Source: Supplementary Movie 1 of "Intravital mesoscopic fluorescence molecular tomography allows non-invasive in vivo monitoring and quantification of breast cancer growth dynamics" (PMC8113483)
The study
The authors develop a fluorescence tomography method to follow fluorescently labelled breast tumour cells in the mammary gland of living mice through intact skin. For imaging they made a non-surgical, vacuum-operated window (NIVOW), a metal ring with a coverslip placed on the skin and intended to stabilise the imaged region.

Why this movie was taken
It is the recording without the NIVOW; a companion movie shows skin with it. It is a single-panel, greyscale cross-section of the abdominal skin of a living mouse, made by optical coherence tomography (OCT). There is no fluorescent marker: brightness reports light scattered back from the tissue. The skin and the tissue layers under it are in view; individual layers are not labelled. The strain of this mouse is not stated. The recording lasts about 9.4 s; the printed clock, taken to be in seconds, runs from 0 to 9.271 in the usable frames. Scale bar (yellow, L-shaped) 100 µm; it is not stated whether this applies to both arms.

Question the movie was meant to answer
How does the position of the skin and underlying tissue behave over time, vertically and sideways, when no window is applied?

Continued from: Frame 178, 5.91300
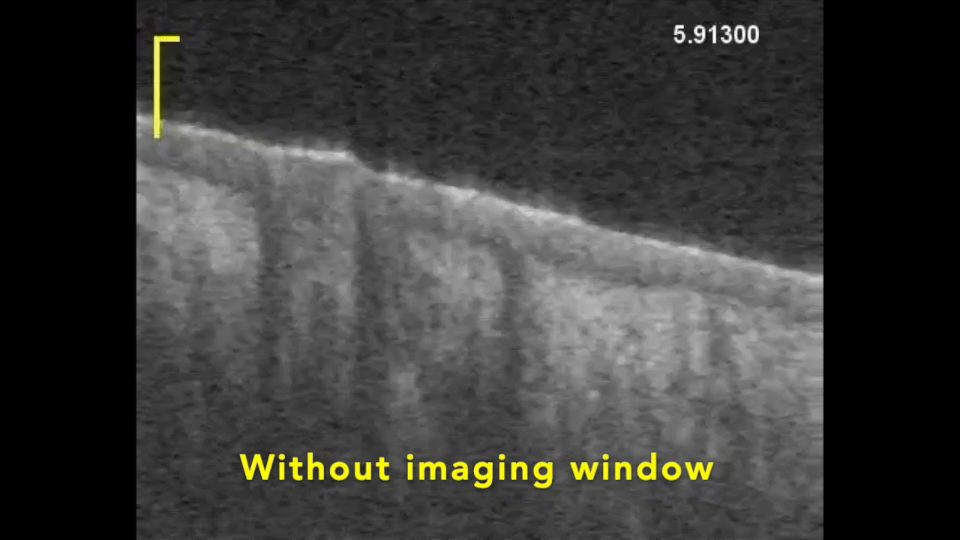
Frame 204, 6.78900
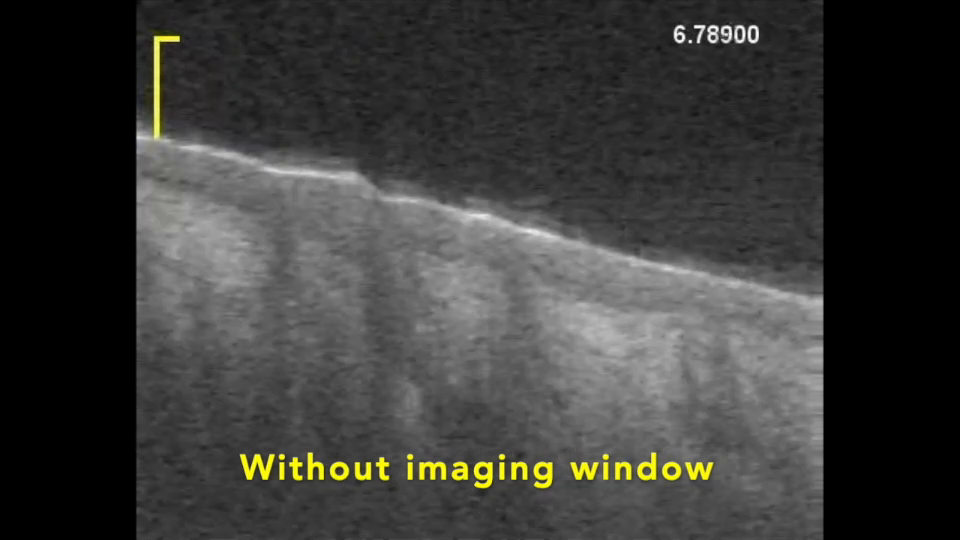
The abdominal wall finishes its sixth recoil and goes through another respiratory pause. The surface falls about 10 µm at its higher end and 15 µm at its lower end by 6.06, nearly holds until about 6.35, then settles only about 5 µm more by 6.66. The resting level changes little from breath to breath, so the skin's elastic attachments still seem to recentre it.

The deep bright spot below the middle shadow stays visible to 6.22, fades at 6.35–6.50 and is back by about 6.7. It faded earlier in the previous pause, so this slip through the imaging plane is probably not locked to breathing phase. The surface meanwhile keeps its fine bob of about ten per second, which the spot does not follow, so the process behind that bob, heartbeat or vibration, does not explain the fading.

At 6.79 the dermal grain blurs and the third shadow pales, about 1.1 s after the same change at 5.71, so a seventh breath is probably starting. Neither a lift nor the usual slide toward the higher end is clear yet, so the first motion may be out of plane.

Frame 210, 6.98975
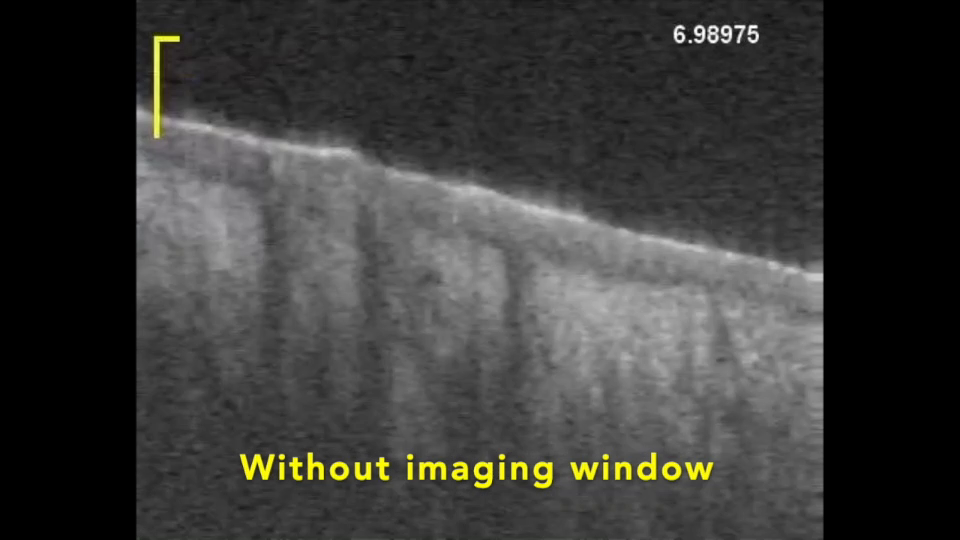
The abdominal wall makes a seventh push and recoil, so the softened dermis at 6.79 did precede a breath. The skin crests near 6.90, again about 1.1 s after the last peak, with the lower end lifted about 165 µm and the higher end about 130 µm. By 6.99 both ends are within roughly 25 µm of rest, consistent with fast elastic expiration that then slows.

The two ends seem to turn at slightly different moments: by 6.92 the lower end has already dropped 30–40 µm while the higher end stays near its top. This resembles the fifth breath and may be a bulge travelling along the wall, though scan timing could still produce it.

The dermal patches remain more than a tenth of the imaged width toward the higher end at 6.92, then are almost home by 6.95, with the skin still about 45 µm high. The sideways return therefore comes no earlier than the first drop at the lower end and then overtakes it, a refinement of the loop suggested earlier.

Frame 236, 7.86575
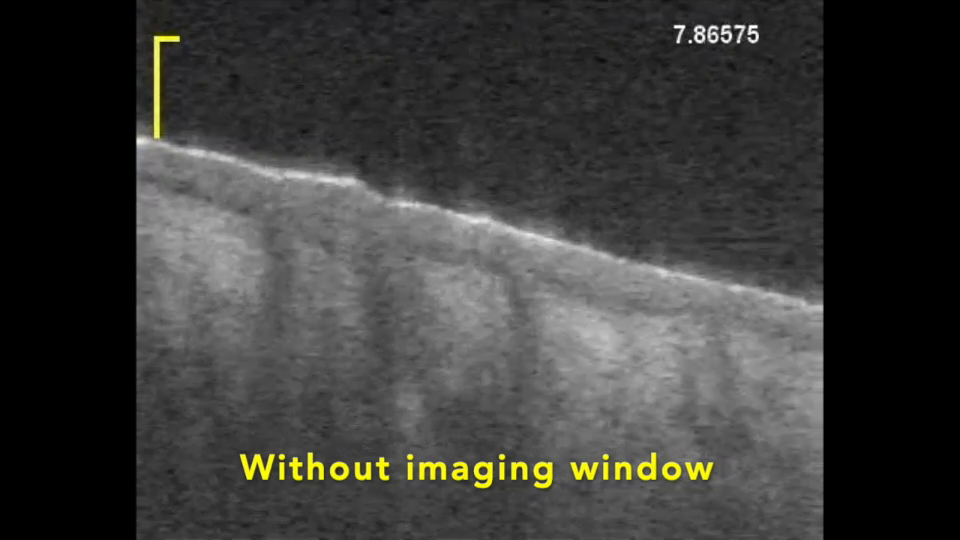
The abdominal wall finishes its seventh recoil and enters another respiratory pause, with the skin again returning to rest. The surface drops about 10–15 µm by 7.12, then settles by roughly another 15–18 µm by 7.8, consistent with elastic recoil followed by slower relaxation. The main dermal shadows drift about 1% of the imaged width toward the lower end by 7.4, then stay put, so sideways recentring again finishes before the height does.

The deep bright spot below the middle dermal shadow is faint near 7.15, distinct at 7.43, faint again by 7.7 and partly back at 7.87. It therefore fades twice in one pause, about half a second apart, further evidence that the small slip through the imaging plane is not locked to breathing.

At 7.87 the dermal grain blurs, about 1.1 s after the same change at 6.79, so an eighth breath is probably starting. The shadows may have edged about 1% of the width toward the higher end, but no clear lift has begun.

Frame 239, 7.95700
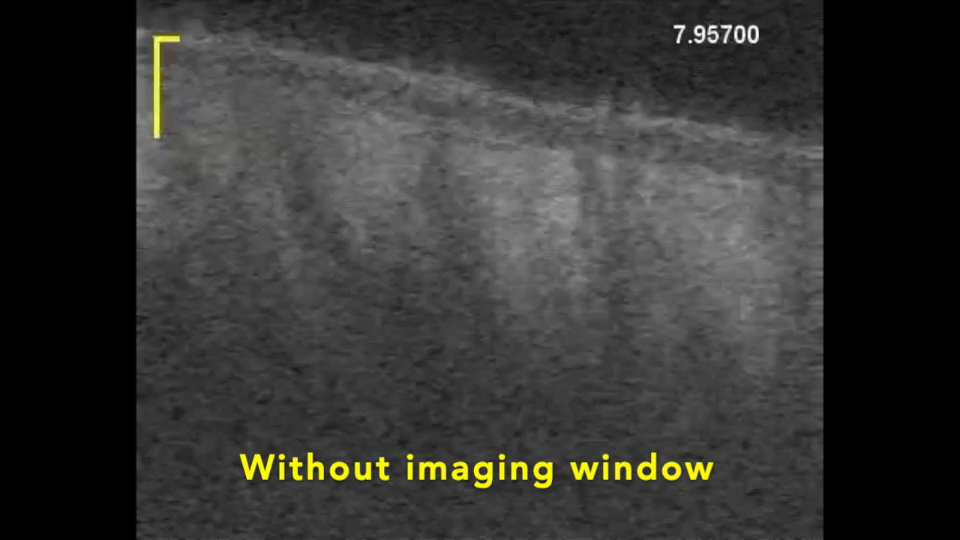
The abdominal wall makes its eighth push, confirming that the blurring at 7.87 came from the start of a breath. By 7.90 the skin has risen about 45 µm at its lower end and 20 µm at its higher end. By 7.96 the total is roughly 155 and 120 µm, with about 60% of that gained after 7.92. The rise therefore speeds up, as expected if the inspiratory muscles, mainly the diaphragm, are still building force. The slope flattens because the lower end rises more, perhaps because it lies over a more compliant part of the wall.

The dermal shadows slide toward the higher end by about 15% of the imaged width, again ahead of the lift: about 35% of the slide is done by 7.90, when the lift is roughly 15–25%, and 55% by 7.92, when the lift is 30–40%. This supports the idea that sideways pull leads inspiration. The superficial band and stratum corneum line begin to reappear at 7.96, so the tissue is probably slowing near its crest, though no reversal is visible yet. The dimmer dermis probably reflects tissue moving away from best focus, not altered structure.

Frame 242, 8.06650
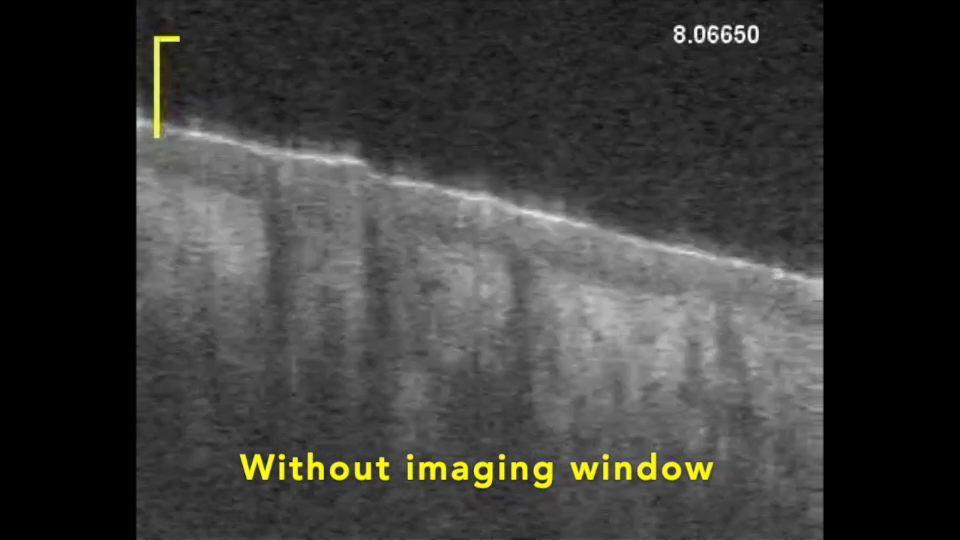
The abdominal wall turns over at the top of its eighth breath and then recoils, probably as the diaphragm relaxes and the stretched wall springs back. The crest falls between 7.96 and 7.99, again about 1.1 s after the last, so eight peaks hold a steady rate near 55 breaths per minute.

At 7.99 the lower end has already sunk about 20 µm while the higher end has edged up by up to 10 µm. This lag also appeared in the fifth and seventh breaths. A bulge passing along the wall would explain it, but the scan sweep could produce the same repeatable delay. The dermal shadows have by now given back about a quarter of their slide, so the sideways return is already under way while the skin is near its top.

Both ends then fall about 85 µm by 8.03, and the shadows slide home in the same step. They then hold while the surface drops another 15–25 µm, ending about 20 µm above rest. Sideways recentring again finishes first. The stratum corneum sharpens and the lower-end streaks return as the tissue slows.

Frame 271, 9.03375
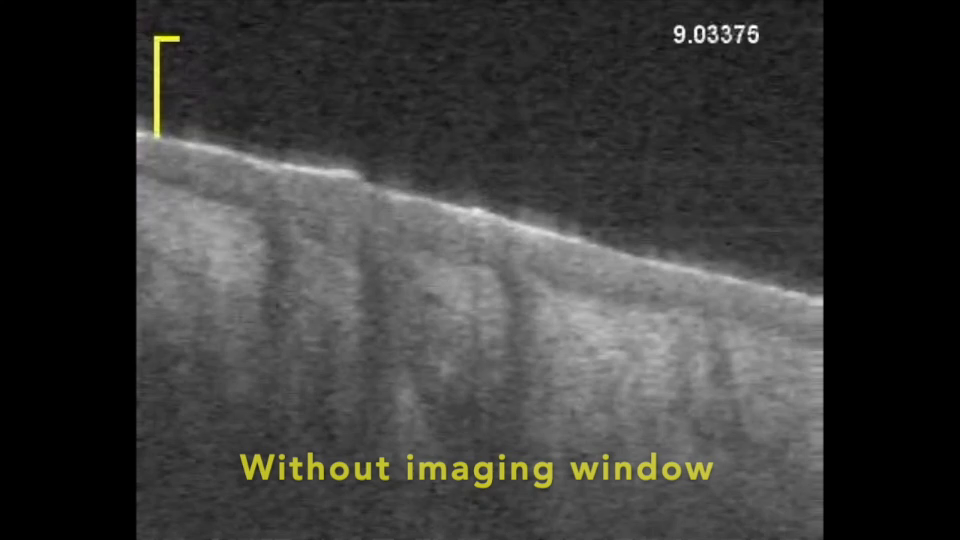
The abdominal wall finishes its eighth recoil and rests for slightly longer than usual. By 8.23 the skin has dropped about 10 µm at its higher end and 15 µm at its lower end. It then settles only a few micrometres more, again consistent with elastic return followed by slow relaxation. On this nearly level surface the bob of about 4 µm, ten times a second, continues.

The deep bright spot below the middle dermal shadow is faint at 8.23–8.40, distinct at 8.56–8.71, faint from about 8.87 and only partly visible again by 9.03. It therefore fades twice in one pause, about 0.6 s apart, similar to the spacing in the previous pause. That is slower than a mouse heartbeat and does not match the breath interval, so the slip through the imaging plane probably has another source, in the tissue or in the scanning itself.

At 9.03 the dermal grain blurs and the shadows edge by up to 1% of the imaged width toward the higher end, so a ninth breath is probably starting. The surface is still at rest, although the earlier rhythm predicted a crest between about 9.02 and 9.10. This breath therefore seems slightly late, suggesting that the respiratory rhythm is regular but not clock-like.

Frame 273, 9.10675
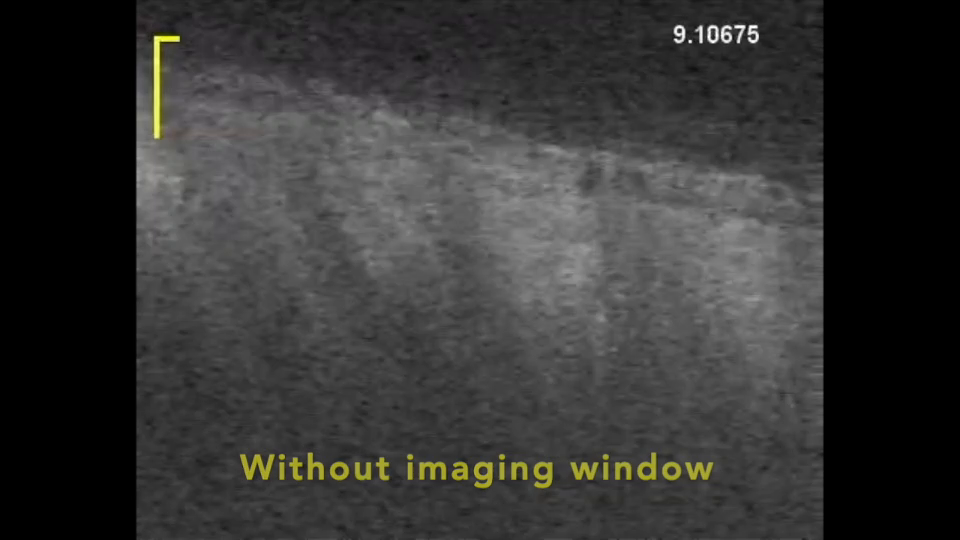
The abdominal wall makes a ninth push, confirming that the blurring at 9.03 marked the start of a late breath. By 9.07 the skin has risen about 20 µm at its higher end and 40 µm at its lower end. By 9.11 the total is roughly 75 and 100 µm. The second step is faster, again fitting inspiratory muscle that is still building force.

Earlier breaths lifted the lower end 155–185 µm, so this push is probably unfinished and no crest is visible yet. The interval since the last crest already exceeds 1.1 s, which supports a slight delay in the respiratory rhythm.

The dermal shadows and bright patches slide toward the higher end by about 4–5% of the imaged width, then roughly 12% in total. That is about 80% of their usual slide, while the lift has reached only 55–65% of its usual height, so the sideways lead appears again. The lost stratum corneum line and smeared dermal grain again fit rapid tissue movement.

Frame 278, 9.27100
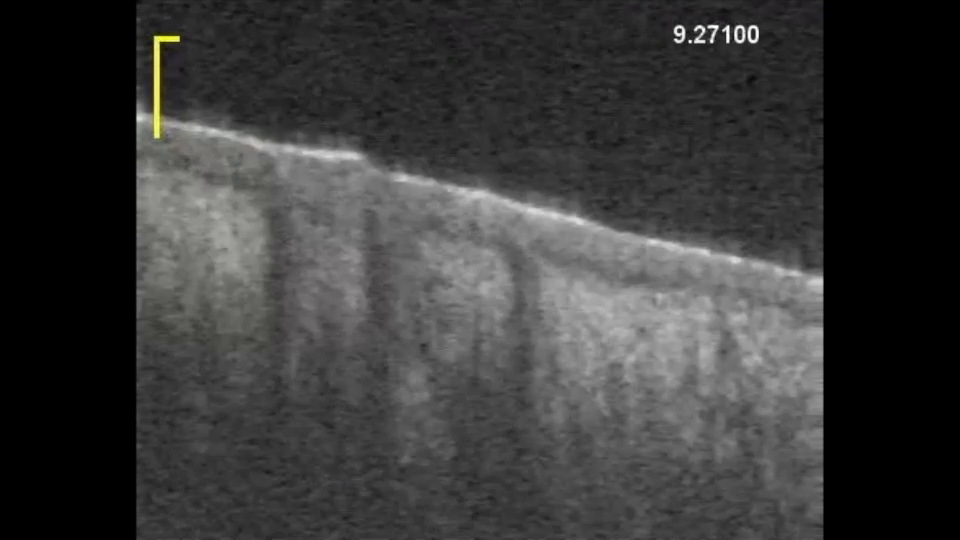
The abdominal wall finishes its late ninth push and recoils, completing another breath. The surface rises about 50 µm more by 9.13, and by 9.16 the higher end edges up while the lower end has begun to sink, the same lag seen in several earlier breaths. This crest comes roughly 1.15–1.2 s after the last, so the delay was real but small. Nine peaks still average about 55 breaths per minute.

The recoil is again fastest first: both ends fall about 95 µm by 9.20, then 20–25 µm, then almost nothing, fitting elastic expiration. The dermal shadows are nearly home by 9.20 and the height follows. The skin ends roughly 20 µm above rest, with its stratum corneum and lower-end streaks sharp again.

Without a window, breathing therefore repeatedly carries the skin well over 100 µm vertically and about 15% of the imaged width sideways, many cell diameters, before its attachments recentre it. Any gland beneath probably moves too, but remains unidentified.

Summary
The skin rides on the abdominal wall, which most likely swells as the diaphragm descends and springs back as it relaxes. Breathing was not recorded separately, but nine similar excursions crest near 0.33, 1.46, 2.57, 3.66, 4.76, 5.82, 6.90, 7.97 and 9.15 s. They average about 55 per minute, slow but plausible for an anaesthetised mouse (75–97 under isoflurane, PMC4858227; about 70 ± 33 under propofol, PMC8493718) and far below heart rate.

Each push takes roughly 0.1–0.2 s, lifts one end of the section about 120–145 µm and the other about 155–185 µm, and tilts the sheet while the dermal shadows slide sideways. Most height is lost within 0.1 s, as expected of elastic recoil, then settling slows. Quiet phases, for example 2.8–3.5 and 8.2–9.0 s, return the skin to within about 10 µm of the same level, so its attachments recentre it. In every pause the whole sheet also bobs by about 4 µm, ten times a second, perhaps from the heartbeat. Stratum corneum and dermal grain blur during movement and sharpen at rest, so the blurring reports motion rather than changed structure. The last breath came slightly late.

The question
Without a window, skin and visible dermis move repeatedly and reversibly: up to about 185 µm vertically and about 15% of the imaged width sideways. If the short scale arm also means 100 µm, that slide is roughly 0.45 mm. The movie answers clearly for vertical skin motion and for its rhythm; the rest frames at 2.46 and 7.87, the recoil at 4.82, and the crests near 0.33, 1.46 and 7.96–7.99 show it. The sideways slide within the section is also clear, because the dermal landmarks return to the same places, but tissue slipping through the imaging plane is not measured. Deeper tissue fades out and no gland is identifiable, so its motion is only inferred. One mouse was recorded, and this movie alone cannot show whether NIVOW helps. In the companion recording with the window, the skin stays within about 2 µm vertically and under 1% of the width sideways, as stabilisation would predict.

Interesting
1. Sideways movement runs ahead of height in both directions, so the skin follows a loop. During the rise in all nine breaths, the slide has covered a larger share of its range than the lift; the shadows are then almost home, by 4.82 and 5.86 for example, while the skin is still 40–65 µm up. Chest or wall tension may pull the skin sideways before the belly bulges, and loose subcutaneous tissue and belly wall may recoil at different rates. The loop is secure, its cause is a guess. Faster volumetric OCT with a chest sensor could map it; cutting subcutaneous attachments post mortem, while inflating the lungs, could test its source.

2. One end lifts more and, in several breaths (6.92, 7.99, 9.16), falls first. A more compliant wall region or a travelling bulge could explain this. The unequal lift is secure; the lag is only about 10 ms, less than one 18 ms OCT frame, so the scan sweep alone could produce it. Reversing the scan direction would tell.

3. Two small movements fill the pauses. The bob at about 10 per second is shared by the whole sheet and is not seen in the companion recording with the window. As a heartbeat it would be about 610 per minute, high for an anaesthetised mouse, so vibration of the apparatus is a real alternative. Separately, a deep bright spot and the dermal texture fade and return about every 0.6 s, at no fixed time after a breath. That is too slow for a mouse heart, which runs at roughly 350–500 per minute under anaesthesia (PMC9185494, PMC4858227); slow muscle movement or scanner drift are guesses. ECG-synchronised OCT, repeated on a fixed phantom, could separate body from apparatus.

